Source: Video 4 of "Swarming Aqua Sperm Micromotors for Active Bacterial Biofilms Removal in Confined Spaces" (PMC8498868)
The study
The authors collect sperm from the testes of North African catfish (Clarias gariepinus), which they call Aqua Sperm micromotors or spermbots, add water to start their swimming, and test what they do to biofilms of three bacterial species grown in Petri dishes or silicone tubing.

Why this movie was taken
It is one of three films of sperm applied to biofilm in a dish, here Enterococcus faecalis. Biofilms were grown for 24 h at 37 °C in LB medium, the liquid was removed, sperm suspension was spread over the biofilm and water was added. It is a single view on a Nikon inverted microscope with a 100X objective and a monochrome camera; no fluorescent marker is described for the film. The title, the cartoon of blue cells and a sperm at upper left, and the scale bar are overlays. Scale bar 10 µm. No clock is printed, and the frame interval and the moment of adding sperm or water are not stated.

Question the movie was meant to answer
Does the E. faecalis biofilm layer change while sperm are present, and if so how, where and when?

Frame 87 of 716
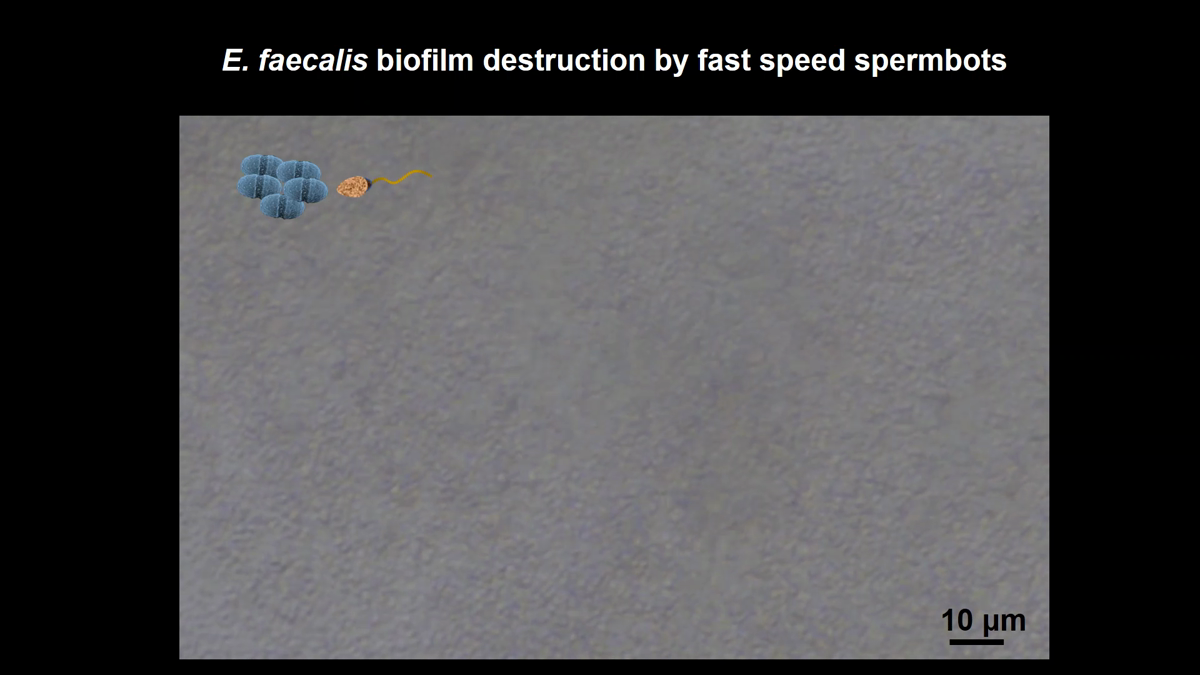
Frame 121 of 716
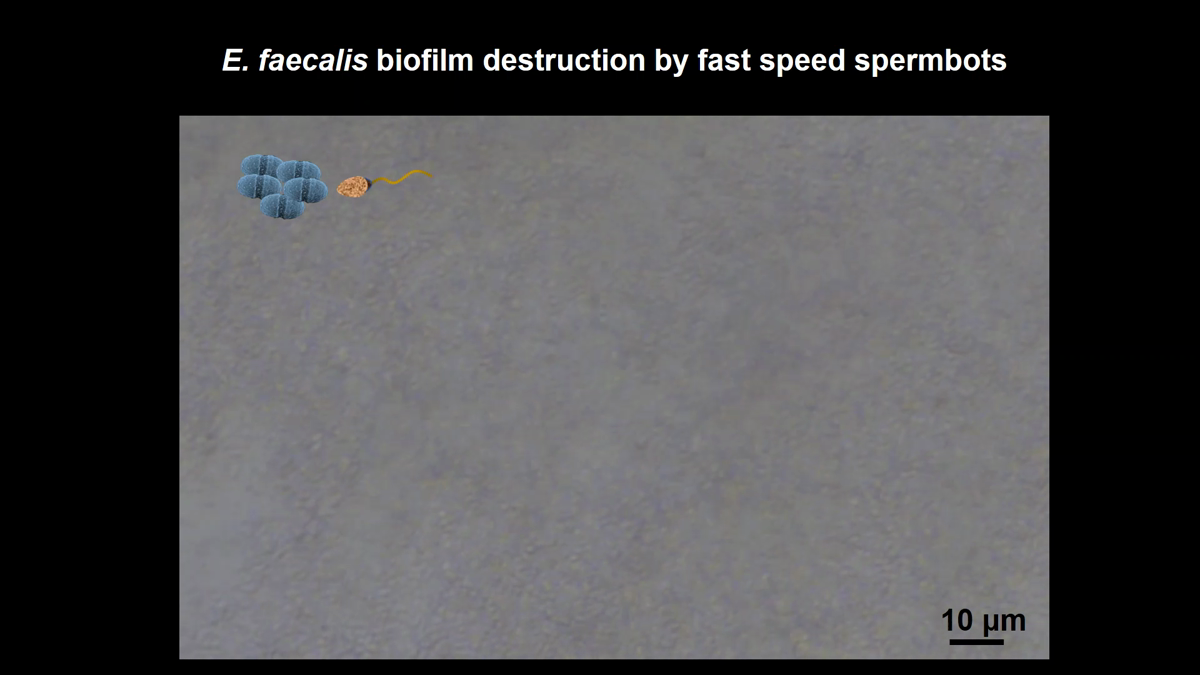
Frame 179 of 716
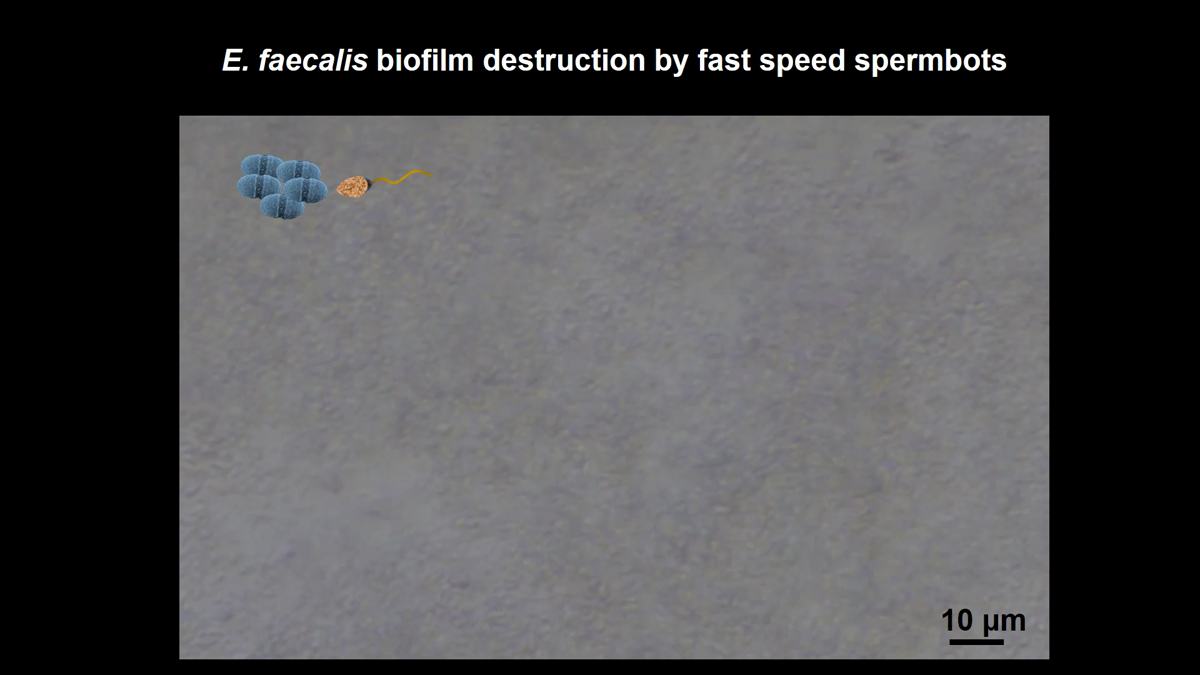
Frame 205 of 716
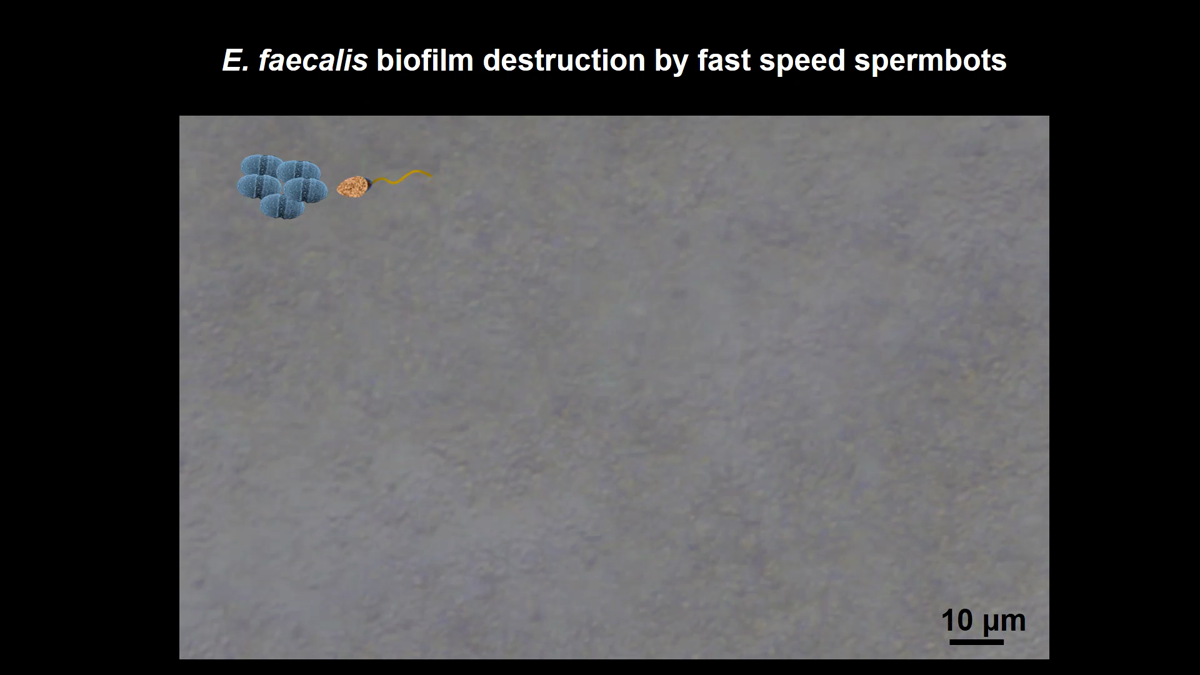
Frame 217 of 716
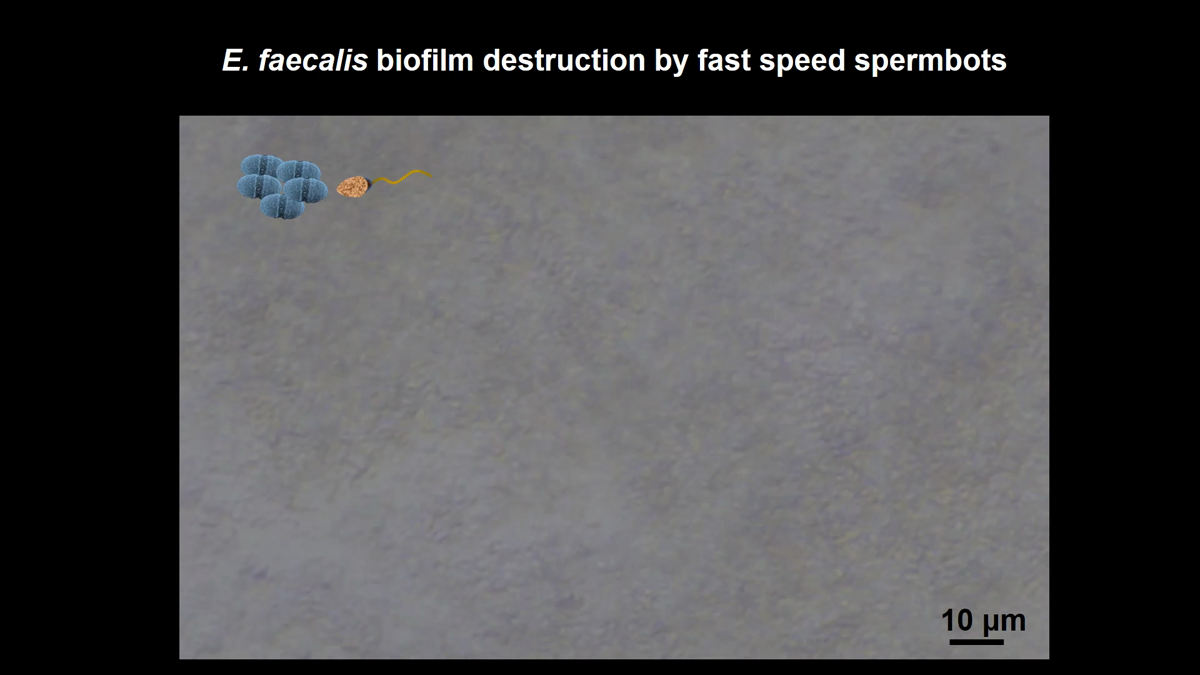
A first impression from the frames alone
A non-motile biofilm slides as a sheared, connected sheet, then stops and does not return. Seen: the layer is almost still until about frame 60. It moves right fastest at about frames 160-205 (notes: roughly 0.2-0.3 µm per frame), has nearly stopped in the left and centre by frame 345, and stays displaced. The left lags the right, so a rigid stage shift cannot explain it. Known: enterococci do not swim, and biofilms are viscoelastic. Inference: adhesion to the dish, or between layers, yielded while lateral cohesion held. The response to treatment here is mobilisation without lasting clearance, which differs from the titled destruction. The load could be sperm thrust, flow of added water, or both.

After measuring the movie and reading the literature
Bacterial layer shifts in bursts, then settles
In one film of catfish sperm on an Enterococcus layer, the grainy layer starts moving at the upper right, shifts rightward in short patchy bursts and then mostly slows, but it does not move as one connected sheet, and the film cannot show whether sperm or added water moved it.

The cause of this motion cannot be tested here: there is no water-only or immotile-sperm film, no clock and no dish mark. What follows is one film.

The Enterococcus layer does move, much as the first reader described. It is nearly still to frame 60, shifts rightward fastest at frames 160-220, and none of three regions returns. Peak regional speeds, up to 0.29 µm per frame, agree with the reader. The left moves less than the centre and right (21.7 against about 36 µm by frame 346), so a camera or stage shift cannot explain it. A known synthetic shift was recovered.

The connected sheet that stops needs correction. Motion begins in the upper right at about frames 46-60 and reaches the left and lower left some 30-70 frames later. It comes in bursts: a tenth of the steps carry 38% of the displacement. By 30 µm apart, velocities correlate at only about 0.2. The right side moves upward until about frame 480. Grain patterns cannot be followed over long gaps even in quiet frames, so displacements are summed local velocities. Cohesion and adhesive failure were not measured, and the evidence leans against field-wide cohesion.

Late in the film, 19 of 55 compact disturbances travel, against 2.4 on average after shuffling the frames, and none in the still opening. Their directions are scattered. Sperm swimming in or over the layer could do this, but no sperm body was identified, the texture does not move consistently with the tracks, and at an assumed frame rate they are slower than the paper's sperm. The prevailing rightward drift suggests flow, perhaps from added water. Grains could also be partly sperm: their texture is finer than that of sperm in water, but the paper's own images show Enterococcus cells as large as sperm heads. A soft layer carried by flow and stirred locally is my best account, at about 50%.

The S. aureus film has a sudden onset but does not settle; P. aeruginosa is not a fair test. Endpoint images and counts show that motility matters for removal but do not record motion.

The paper reports disruption in about 30 s, without sliding, front or bursts. A moving front with displacement reaching a plateau is known for biofilm under air jets. This is a modest new case with no resolved cause.

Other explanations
1. Added-water flow or meniscus motion alone, 20%. For: prevailing direction, front from one side. Against: late disturbances have scattered directions; endpoint images keep E. faecalis after water, though they do not record motion.
2. The moving grains are largely the spread sperm, activated as water arrives, 20%. For: onset then decay; Figure 3 shows E. faecalis cells about 2 µm long and the paper gives sperm heads 1.58-1.85 µm, so size cannot name the grains. Against: half-width of texture correlation 3.0 px at frame 1 versus about 5.5 px for sperm in water, 3.4-3.9 px after onset; focus and crowding affect this.
3. Reader's connected sheet with adhesive yielding, 7%. For: net shift without return, left lag. Against: short correlation length, bursts, scatter; adhesion, cohesion and slip depth are unmeasured.
4. Stage, focus or compression artefact, 3%. For: local defocus. Against: motion differs by region, oblique front, overlays fixed, control shift recovered. Focus or height change probably adds to decorrelation.

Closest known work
PMC6946800, passages read: nearest opened outside paper. Air jets on Streptococcus mutans give a moving disruption front, displacement that slows to a plateau, ripples and fluidisation. Same: biofilm displaced from a front, then settling. Different: fast external jet, millimetre scale, cleared cavity, no swimmers. Left as new: a slow, patchy, bursting shift in an E. faecalis layer with sperm present, cause unknown. PMC8498868, read: same film, no sliding or front. Not opened, abstracts only: PMC9273218 (bacteria swimming in biofilm matrix), PMC5466690 (sperm groups in viscoelastic fluid), PMC9544383 and PMC8352988 (biofilm deformation or migration models). Seven searches of titles and abstracts (checks among them six numbered outputs) gave no exact match; the true count of searches is six.

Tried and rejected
Ten-frame velocimetry failed at peak (0.15-0.20), so two-frame matching was used; one dense run gave no output. Long-gap texture matching is uninformative: it fails in quiet frames too. Single-load stick-slip was suggested by the kymographs but late tracks have scattered directions and inconsistent texture motion. The same tracker found only 4 tracks, 2 mobile, during the onset (frames 41-121), so the onset front rests on arrival times, not on tracked disturbances. A leftward pulse lag appeared only at frames 50-140 and short separation in most rows; some long-separation peaks had the opposite sign. Grain size does not separate bacteria from sperm.

